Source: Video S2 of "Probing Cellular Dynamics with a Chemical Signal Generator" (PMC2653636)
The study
The authors build a microfluidic device in which two fluid streams flow side by side through a 500 µm wide channel. Feedback control of the inlet pressures shifts the boundary between the streams across the channel, so that cells attached inside can be exposed to a chemical in a chosen time pattern.

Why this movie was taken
It is an example of cells given a stimulus that varies in time. Living NIH 3T3 mouse fibroblasts are loaded with Fluo-4 AM (green, brighter when cytosolic calcium rises). One stream is low-calcium Ringer's solution (1 µM calcium); the other is the same solution plus 1 µM ionomycin, a calcium ionophore. The position of the boundary is varied sinusoidally; the boundary itself is not visible in the fluorescence images. Single-panel widefield fluorescence, 63× oil objective. Images were taken 1 s apart, so the 181 frames would cover about 3 min if each frame is one image. No clock or scale bar is visible in the first and last frames.

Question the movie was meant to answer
Does the calcium signal in the cells change over time as the stream boundary is moved, and if so, how and in which cells?

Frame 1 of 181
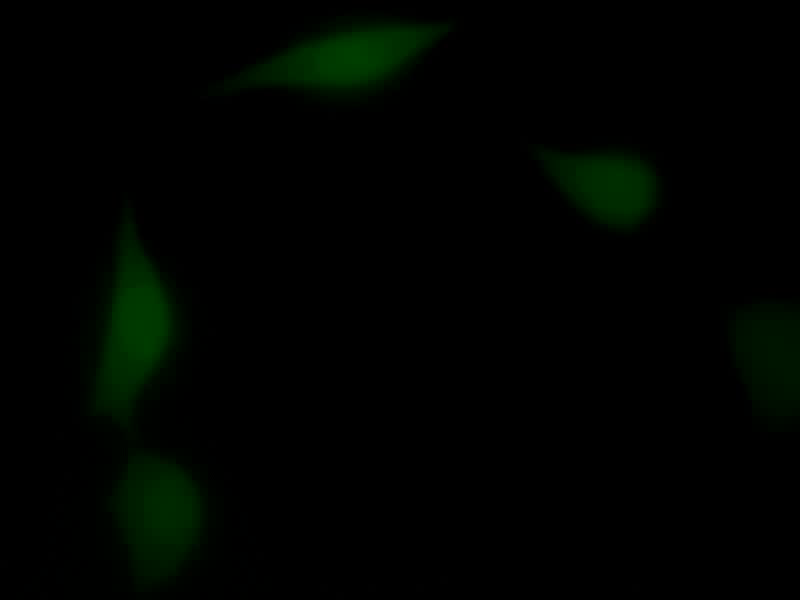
These NIH 3T3 fibroblasts normally hold cytosolic calcium near 100 nM, with SERCA pumps loading the endoplasmic reticulum (ER) and plasma-membrane pumps exporting the ion. Ionomycin bypasses channels by carrying calcium across membranes down its gradient. Because the bath holds only 1 µM calcium instead of the usual millimolar level, the inward gradient is shallow, so a response here would probably draw heavily on ER stores, with a smaller contribution from entry; in other NIH 3T3 work, 2 µM ionomycin raised cytosolic calcium even in calcium-free medium (PMC5983841). The moving boundary tests whether cells follow the ionophore's arrival and withdrawal: each rise depends on how fast ionomycin enters the membranes, and each recovery on how fast it washes out and the pumps clear calcium. Stores that do not refill could make later responses smaller.

Five cells are visible, one cut off by the field edge, and all are dim, which fits resting or near-resting calcium. Fluo-4 fills each cell diffusely, out into the tapered processes of the spindle-shaped cells, with no local hot spot; the middle of each cell is brightest, as expected where a cell is thickest. The two spindle-shaped cells are somewhat brighter and the cut-off cell faintest, but Fluo-4 is a single-wavelength dye, so dye loading, cell thickness or focus could explain this as well as calcium. One frame cannot show which cells, if any, already lie in ionomycin; each cell's own change over time will be the useful measure.

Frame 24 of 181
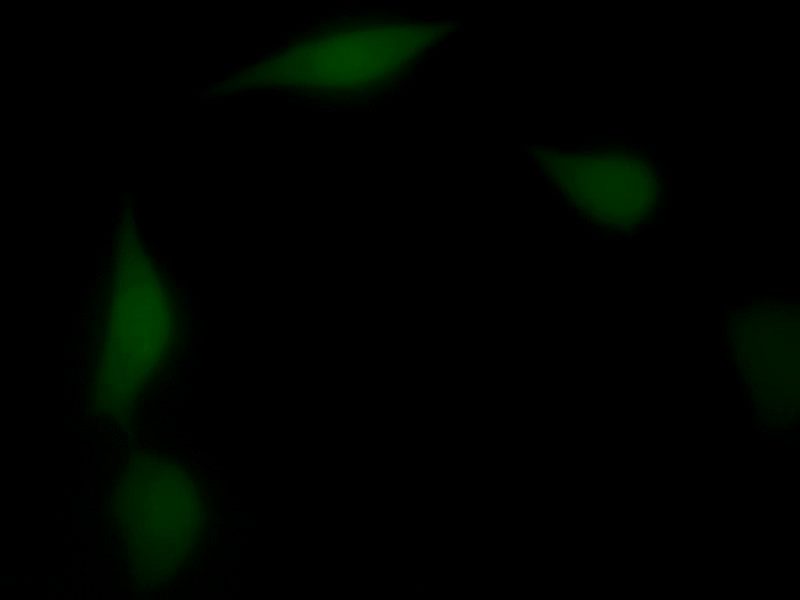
All five fibroblasts hold a nearly steady calcium level over these roughly 23 s: each keeps its own Fluo-4 brightness to within about 3-4%, with no abrupt rise, no wave crossing a cell and no lasting local hot spot. Leak into the cytosol is therefore probably still balanced by SERCA and plasma-membrane pumps. The simplest reading is that the ionomycin stream has not yet reached these cells, or has not delivered enough ionophore to outpace the pumps. Because the boundary is invisible, the frames cannot separate these, and a calcium change too small for the dye to show also remains possible.

The nearly flat trace gives each cell a usable baseline. The two spindle-shaped cells creep up most, by about 3%, too slowly to resemble a calcium spike; a slow focus change could do this as well as calcium. There is no sign of bleaching or dye leakage, and the cells keep their shape and position, so a large later brightening would be hard to blame on drift. The ranking among cells is unchanged, which fits stable differences in dye loading or thickness, though stable differences in resting calcium would look the same.

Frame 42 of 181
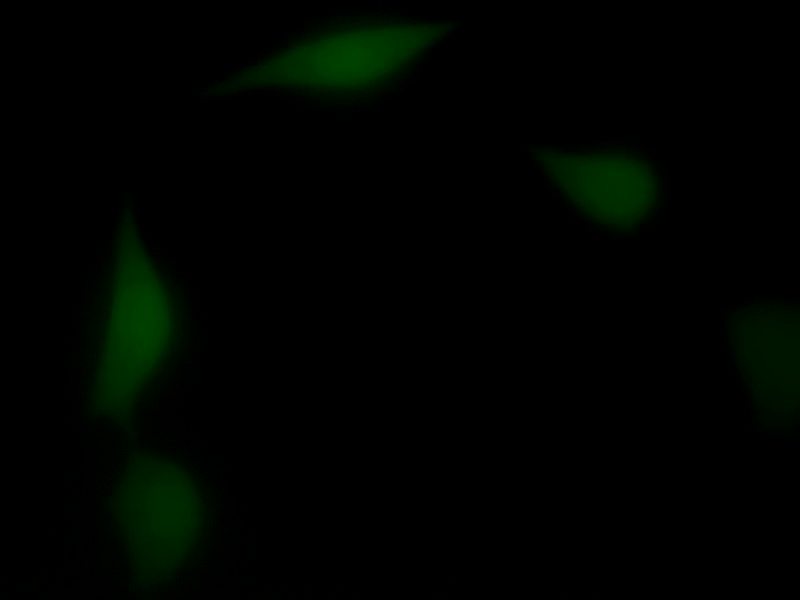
The fibroblasts are still holding their resting calcium balance. Over these 18 s, no cell changes its Fluo-4 signal by more than about 2%, either in the cell body or along the processes, so the baseline now spans about 41 s. Across that time the two spindle-shaped cells have crept up by about 4% in all while the lowest and cut-off cells have stayed level; this slow drift should be subtracted before small, late differences in those two cells are read as calcium.

The length of this quiet period makes it less likely that ionomycin has already arrived and is merely slow to act, since the ionophore acts directly on membranes and can release stored calcium without needing much calcium outside (PMC5983841, also in NIH 3T3 cells). Probably all five cells still lie in the plain Ringer's stream, although the invisible boundary leaves this unproven.

The cells also show no spontaneous calcium spikes, and any shear from the flow is not raising calcium visibly. If one cell later brightens, that rise would therefore stand out from its own background activity.

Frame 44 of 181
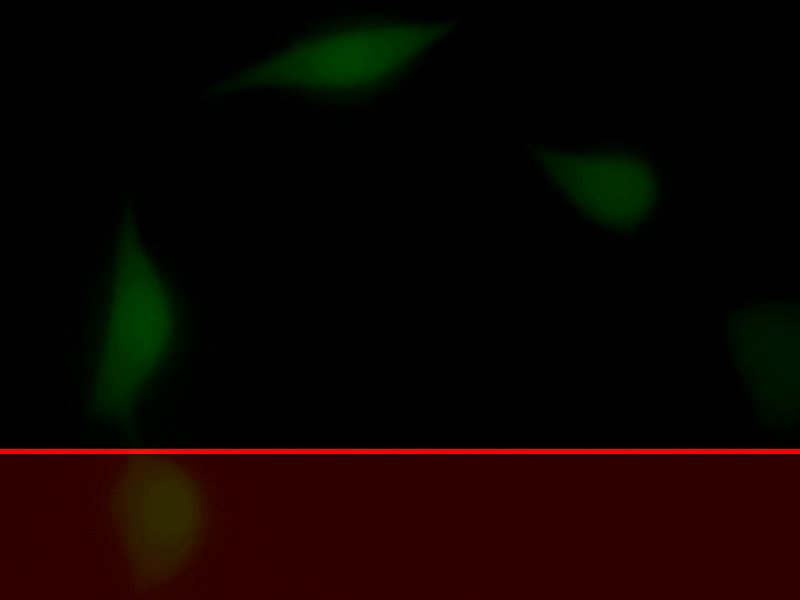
The lowest fibroblast is probably meeting ionomycin for the first time, while the other four still lie mostly or wholly in plain Ringer's. A drawn line with shading, apparently the authors' marker for the ionomycin stream, enters the field, crosses this cell's lower part and within about 1 s has passed its body. It now sits near the tail of the neighbouring spindle-shaped cell. This supports the earlier guess that the quiet period was unstimulated, and the boundary, though not fluorescent, can now be followed.

The lowest cell's Fluo-4 signal is only just lifting off its baseline, by about 5%, and the other four are unchanged. The shading changes the cell's displayed hue but leaves its Fluo-4 signal readable. The start is small because the ionophore must diffuse through the blurred stream edge and the fluid next to the cell, enter the plasma membrane, and reach the ER before leak outpaces the pumps. If exposure drives the response, this cell should brighten first.

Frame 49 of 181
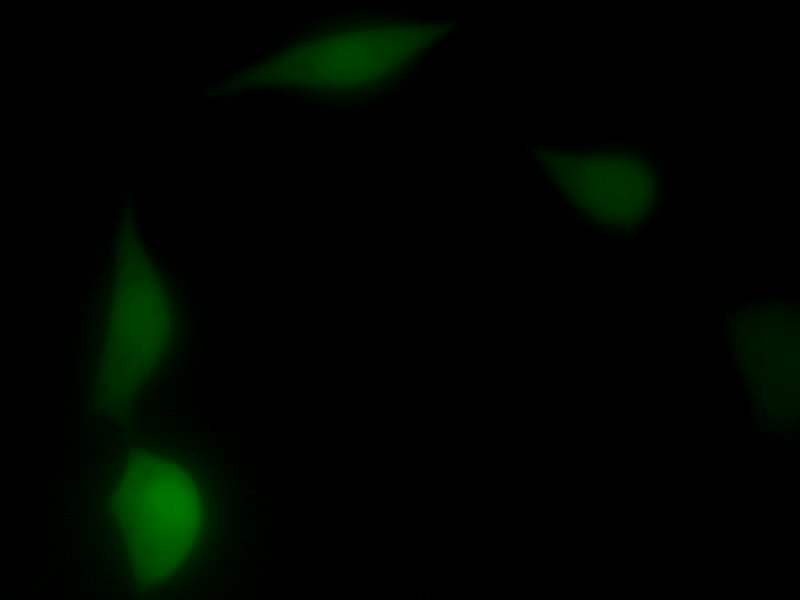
The lowest fibroblast is now raising its cytosolic calcium, as predicted, while no other cell shows a comparable rise. Its Fluo-4 signal climbs clearly within about 1 s of the stream marker covering its body, reaches half of its rise about 3 s after coverage and stands near three times its baseline. The tint has gone, and the cell is still the brightest in the field. Its near and far ends rise together, with no wave front at one frame per second, which fits ionomycin acting over much of its membrane. ER release probably supplies most of the calcium, though some entry is possible.

The marker paused over the neighbour's tail and the lower part of the cut-off cell for about 3 s, then withdrew from the field. The cut-off cell answers only slightly and locally: its covered lower end gains roughly 20-40% while its uncovered top barely changes, so a brief dose at the blurred stream edge probably raised calcium only where it landed. The neighbour gains about 4%, most at the tail, which could be the same effect or glow from the bright cell beside it. The lowest cell keeps climbing just after withdrawal, probably because ionophore remains in its membranes and leak still outpaces the pumps.

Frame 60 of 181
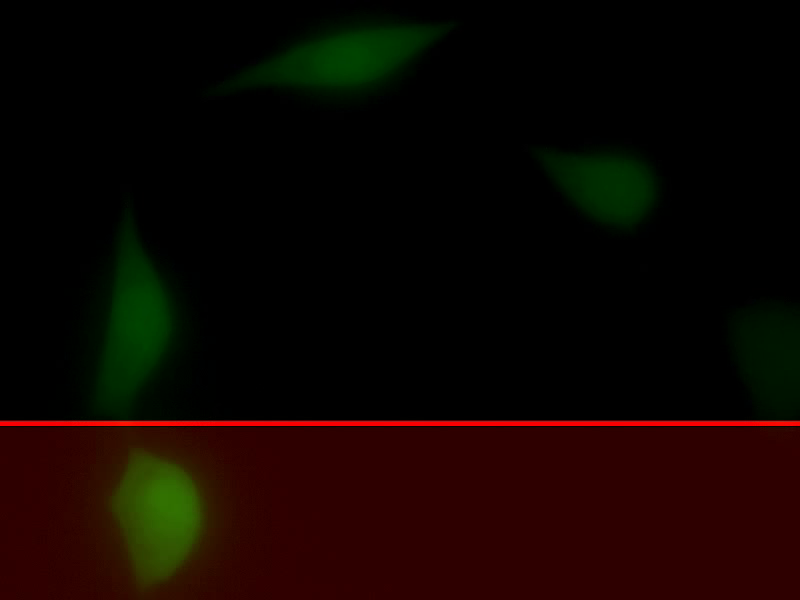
The lowest fibroblast keeps its cytosolic calcium high after the ionomycin stream has left, but not level. Its Fluo-4 signal goes on rising for about 3 s after withdrawal, peaks at just over three times baseline, and then falls by about 10% while still in plain Ringer's. Ionomycin is lipophilic and probably lingers in the membranes, so leak from the ER, plus some entry, at first still exceeds SERCA and plasma-membrane export; as the ionophore washes out, the pumps begin to gain. About 15% of the rise has been cleared, so recovery has started but is slow.

The far spindle-shaped and teardrop-shaped cells stay at baseline. The small local rise in the cut-off cell's lower end partly fades, and the spindle-shaped neighbour remains only slightly above its earlier level. This strengthens the reading that their exposure was too small, rather than their response merely late.

The stream has now returned, about 16 s after its first arrival, covering the responding cell and again touching those two cells' lower ends. The second pulse therefore meets a lowest cell that has only partly recovered, and its calcium is still edging down in this frame.

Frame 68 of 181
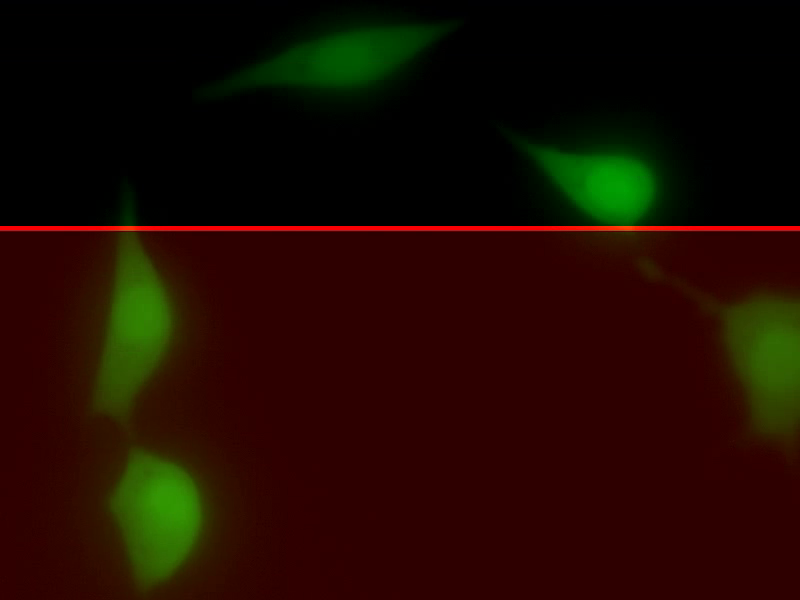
The second, deeper ionomycin pulse is recruiting the cells that the first pulse spared, in the order the stream reaches them. The marker sweeps over all five fibroblasts within about 5 s. The cut-off cell and the spindle-shaped neighbour start to brighten within about 1 s of being covered, the teardrop-shaped cell about 1 s after them, and the far spindle-shaped cell last. The far cell, fully covered only briefly, shows a modest rise of about 35%, whereas the cut-off cell rises almost fivefold. This supports the view that the earlier silence reflected too little exposure, not unresponsive cells. Direct ionophore delivery explains the order better than calcium passing between cells; the covered end of the cut-off cell also leads its far end by a fraction of a second.

The teardrop-shaped cell is now uncovered and strongly bright. Its rounded centre, probably the nucleus plus thick cytoplasm, is brightest, but it was so at rest too and gains no more in proportion than the thin parts, so thickness or dye distribution is enough to explain it. Thin processes emerge as their Fluo-4 signal rises, including one from the cut-off cell toward the teardrop cell. The lowest cell also climbs again, by about a third, to well above its first peak. Its stores were therefore not empty, or entry helps, and its dye was not saturated before.

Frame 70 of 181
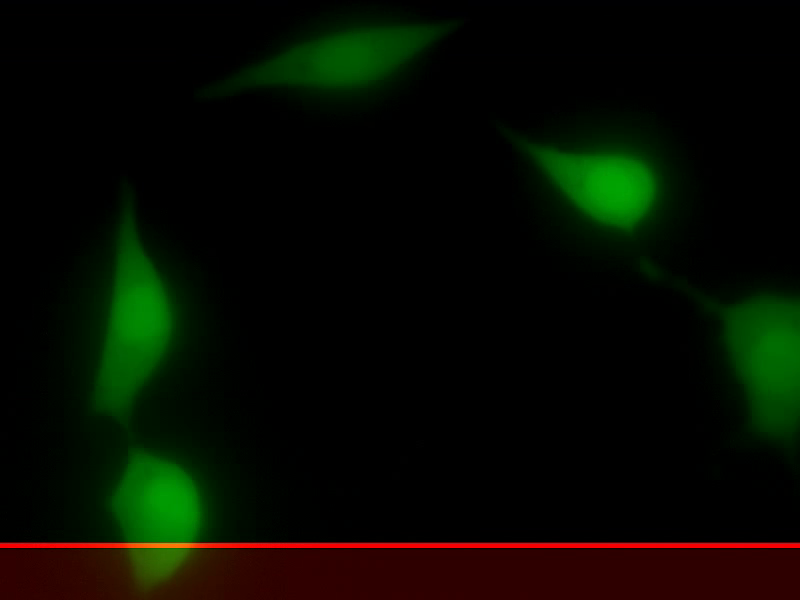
All five fibroblasts stay at their raised calcium levels as the ionomycin stream pulls back, so the response again outlasts the exposure. Within about 2 s the marker retreats until it covers only the lower end of the lowest cell. The spindle-shaped neighbour and the cut-off cell are now free of the tint and still clearly brighter than at rest.

No cell shows a clear fall, and four of the five are still edging up, by about 2-6%. The lowest cell did the same for about 3 s after its first pulse before it began to fall, so continued climbing here fits ionophore held in the membranes keeping leak ahead of the pumps for a few seconds. The far spindle-shaped cell has stopped rising and remains only modestly raised. It was the first to be uncovered, and its weaker response fits its shortest exposure and therefore probably a smaller ionophore load, though differences in dye loading or store content could also contribute.

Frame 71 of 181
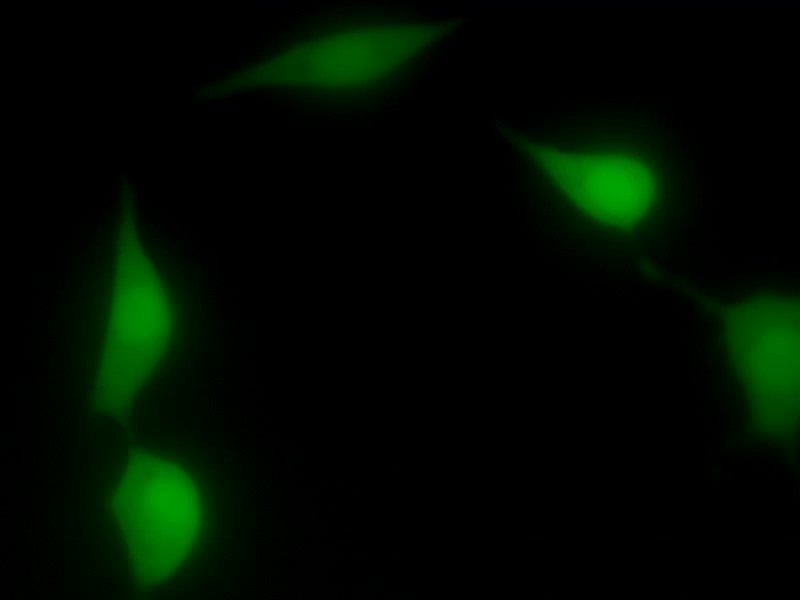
All five fibroblasts are now back in plain Ringer's, with cytosolic calcium still raised. The ionomycin stream marker has left the field, ending a second pulse of about 12 s. In this 1 s step no cell's Fluo-4 signal changes by more than about 1%; only the far spindle-shaped cell, uncovered earliest, may be starting to dip. One second is too short for the pumps to clear much calcium while ionophore remains in the membranes.

The lowest cell, now fully uncovered, stands nearly 25% above its first peak and almost 40% above its level when this pulse began. A second dose therefore added calcium on top of what was left from the first, which shows that its dye had room to report more and that its ER, or entry from the bath, could still supply it. The coming stimulus-free interval tests whether the newly recruited cells hold or decline, particularly the weakly responding far spindle-shaped cell, whose probably smaller ionophore load might let its pumps catch up sooner.

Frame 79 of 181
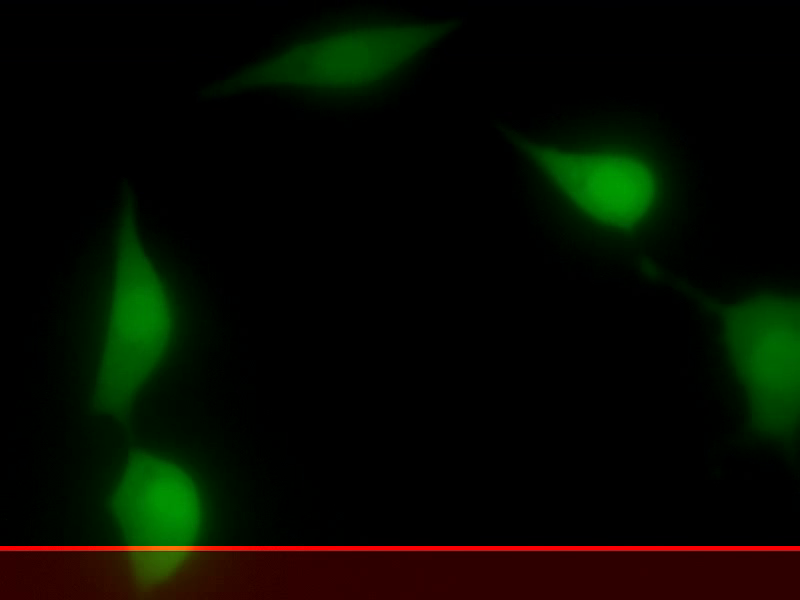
All five fibroblasts are starting to clear calcium during roughly 8 s in plain Ringer's. The far spindle-shaped cell leads, losing over a third of its rise above baseline; the lowest cell's spindle-shaped neighbour loses about a sixth, and the teardrop-shaped, lowest and cut-off cells less than a tenth each. The decline is a gradual, whole-cell fade. SERCA and plasma-membrane pumps are therefore probably beginning to outpace leak as ionomycin washes out of the membranes and stores drain. The nearly flat early baseline makes bleaching a less likely explanation, though calcium-bound dye emits more and could bleach faster.

The far spindle-shaped cell's quick fall fits its brief exposure, early uncovering and probably small ionophore load. The neighbour falls faster than the cut-off cell although the stream covers both for similar times, so exposure time alone does not set recovery; pump capacity or store content may differ, and a dye response that flattens at high calcium would hide part of the fall in some cells.

The stream marker now returns over the lowest cell's lower end, about 20 s after its second arrival. The third pulse therefore finds recovery incomplete, and no response to it is visible yet.

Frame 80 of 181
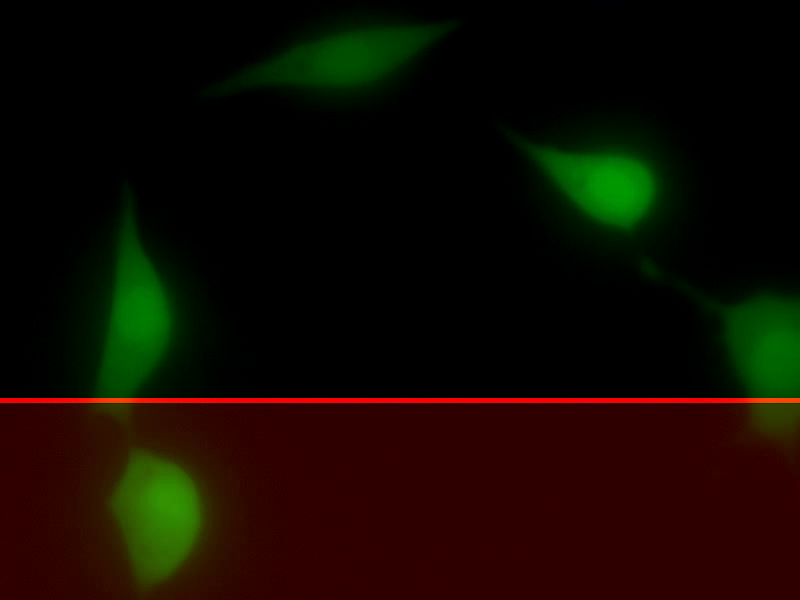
The third ionomycin pulse has reached the cells nearest the stream, but none has yet answered it. Within 1 s the marker covers the whole lowest fibroblast and the lower ends of its spindle-shaped neighbour and the cut-off cell. All five cells are still losing Fluo-4 signal, by up to about 1-2% in this step, covered or not, so pump clearance is still ahead of leak everywhere. The marker's shading changes only the lowest cell's displayed hue, not its slowly falling calcium signal.

A turnaround within this single second would be early. Rises from a low resting level began about 1 s after coverage, but here fresh ionophore must first stop an ongoing decline. The neighbour makes a useful test because it has cleared about a sixth of its rise. A renewed rise would mean that its stores, or entry from the bath, can still supply calcium; a weak one would fit drained stores, provided the stream covers it as fully as before.

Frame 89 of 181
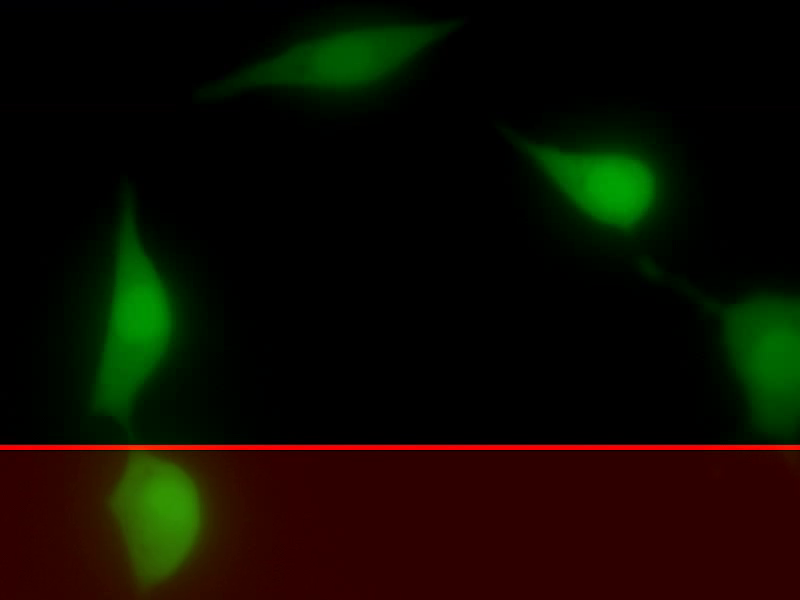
The third ionomycin pulse turns the decline into a new rise in all five fibroblasts, so their stores were not empty, or entry from the bath can still supply calcium. Each cell first keeps falling, reaches its lowest point about 1-2 s after the stream covers it, and then climbs. From that trough the spindle-shaped neighbour, fully covered for about 7 s, gains about 23%, and the far spindle-shaped cell, covered for only about 3-4 s, gains about 22%; both end above their second-pulse peaks. The teardrop-shaped cell gains about 12% and returns almost to its earlier peak. New ionophore probably adds to what their membranes retained, letting leak overtake the pumps again.

The lowest and cut-off cells gain only about 4%. They had also fallen least, so they had little to regain; the lowest cell spends the longest in ionophore and the least time in Ringer's. A dye response that flattens at high calcium, a leak-pump balance near its limit or partly depleted stores could also contribute. The response therefore seems to depend on how far each cell had recovered, as well as on exposure.

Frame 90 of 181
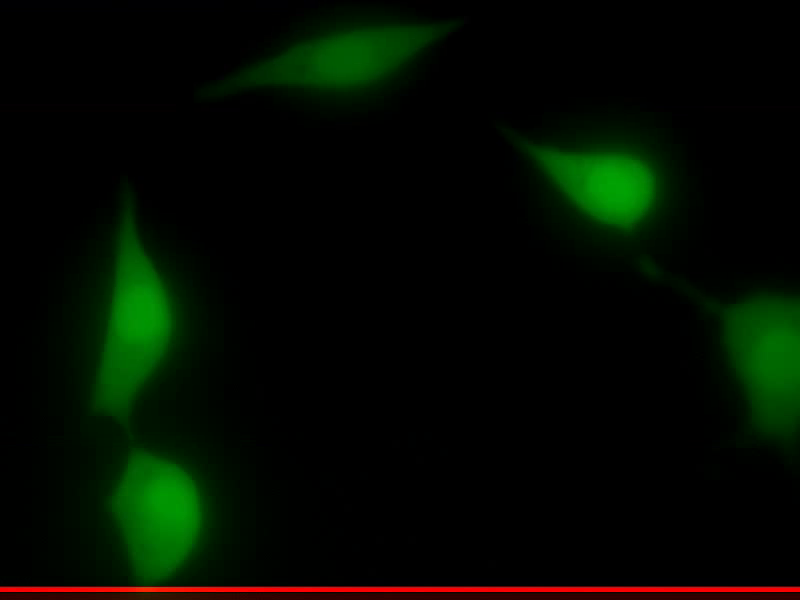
All five fibroblasts keep their raised cytosolic calcium as the third ionomycin pulse ends, about 11 s after it began. In 1 s the stream marker withdraws across the lowest cell's body to its lower tip, and no cell changes its Fluo-4 signal by more than about 0.5%: each is at, or just past, the crest of its response. Ionophore held in the membranes probably still supports the leak, and 1 s is too short to judge pump clearance.

The lowest cell is bright throughout and stands about 3% below its second-pulse peak, so repeated exposure has neither driven it higher nor visibly exhausted its signal. Since the second pulse lifted it well above the first, its dye was not saturated then; a leak-pump balance near its limit, or a dye response that is flattening at this higher level, could explain why it now repeats rather than adds. Partly drained stores alone would have to be offset by continued entry to hold this level. The next interval in Ringer's tests whether the far spindle-shaped cell and the neighbour again decline first, as they did after the second pulse.

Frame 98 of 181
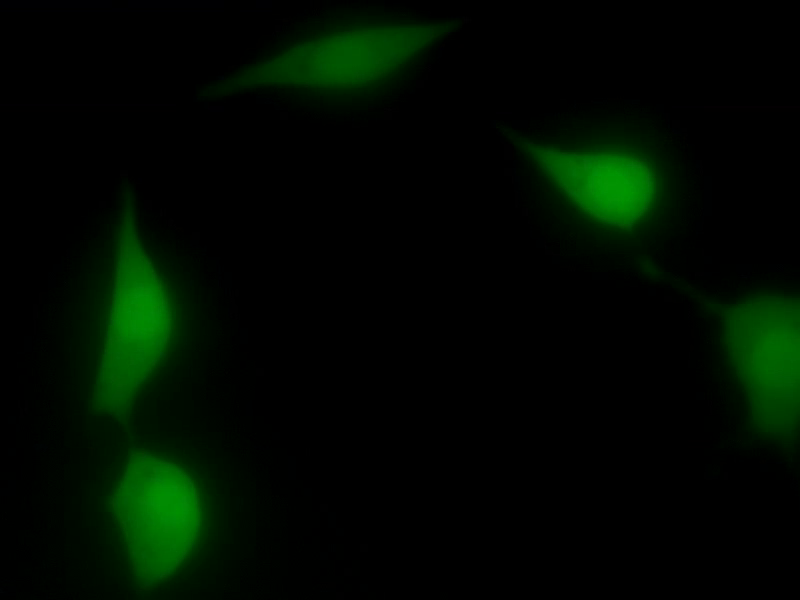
The two spindle-shaped fibroblasts again lead the recovery, though all five now decline in the roughly 7 s of plain Ringer's. Measured against each cell's own rise, the far spindle-shaped cell loses over a quarter, the neighbour about 15%, and the teardrop-shaped, lowest and cut-off cells about 8-12%. In plain brightness the losses are similar, about 6-9% in every cell, so no cell is truly holding a plateau.

The same order after two pulses suggests that recovery speed differs consistently between the cells under this stimulus, probably because of pump capacity and retained ionophore, although a dye response that flattens at high calcium could hide part of the early fall in the brighter responders. All five remain above their resting brightness. Each rise takes seconds but clearance is slower, so the cells smooth the oscillating stimulus into a raised level with a small ripple in every cell, largest in the spindle-shaped ones, rather than following each withdrawal fully.

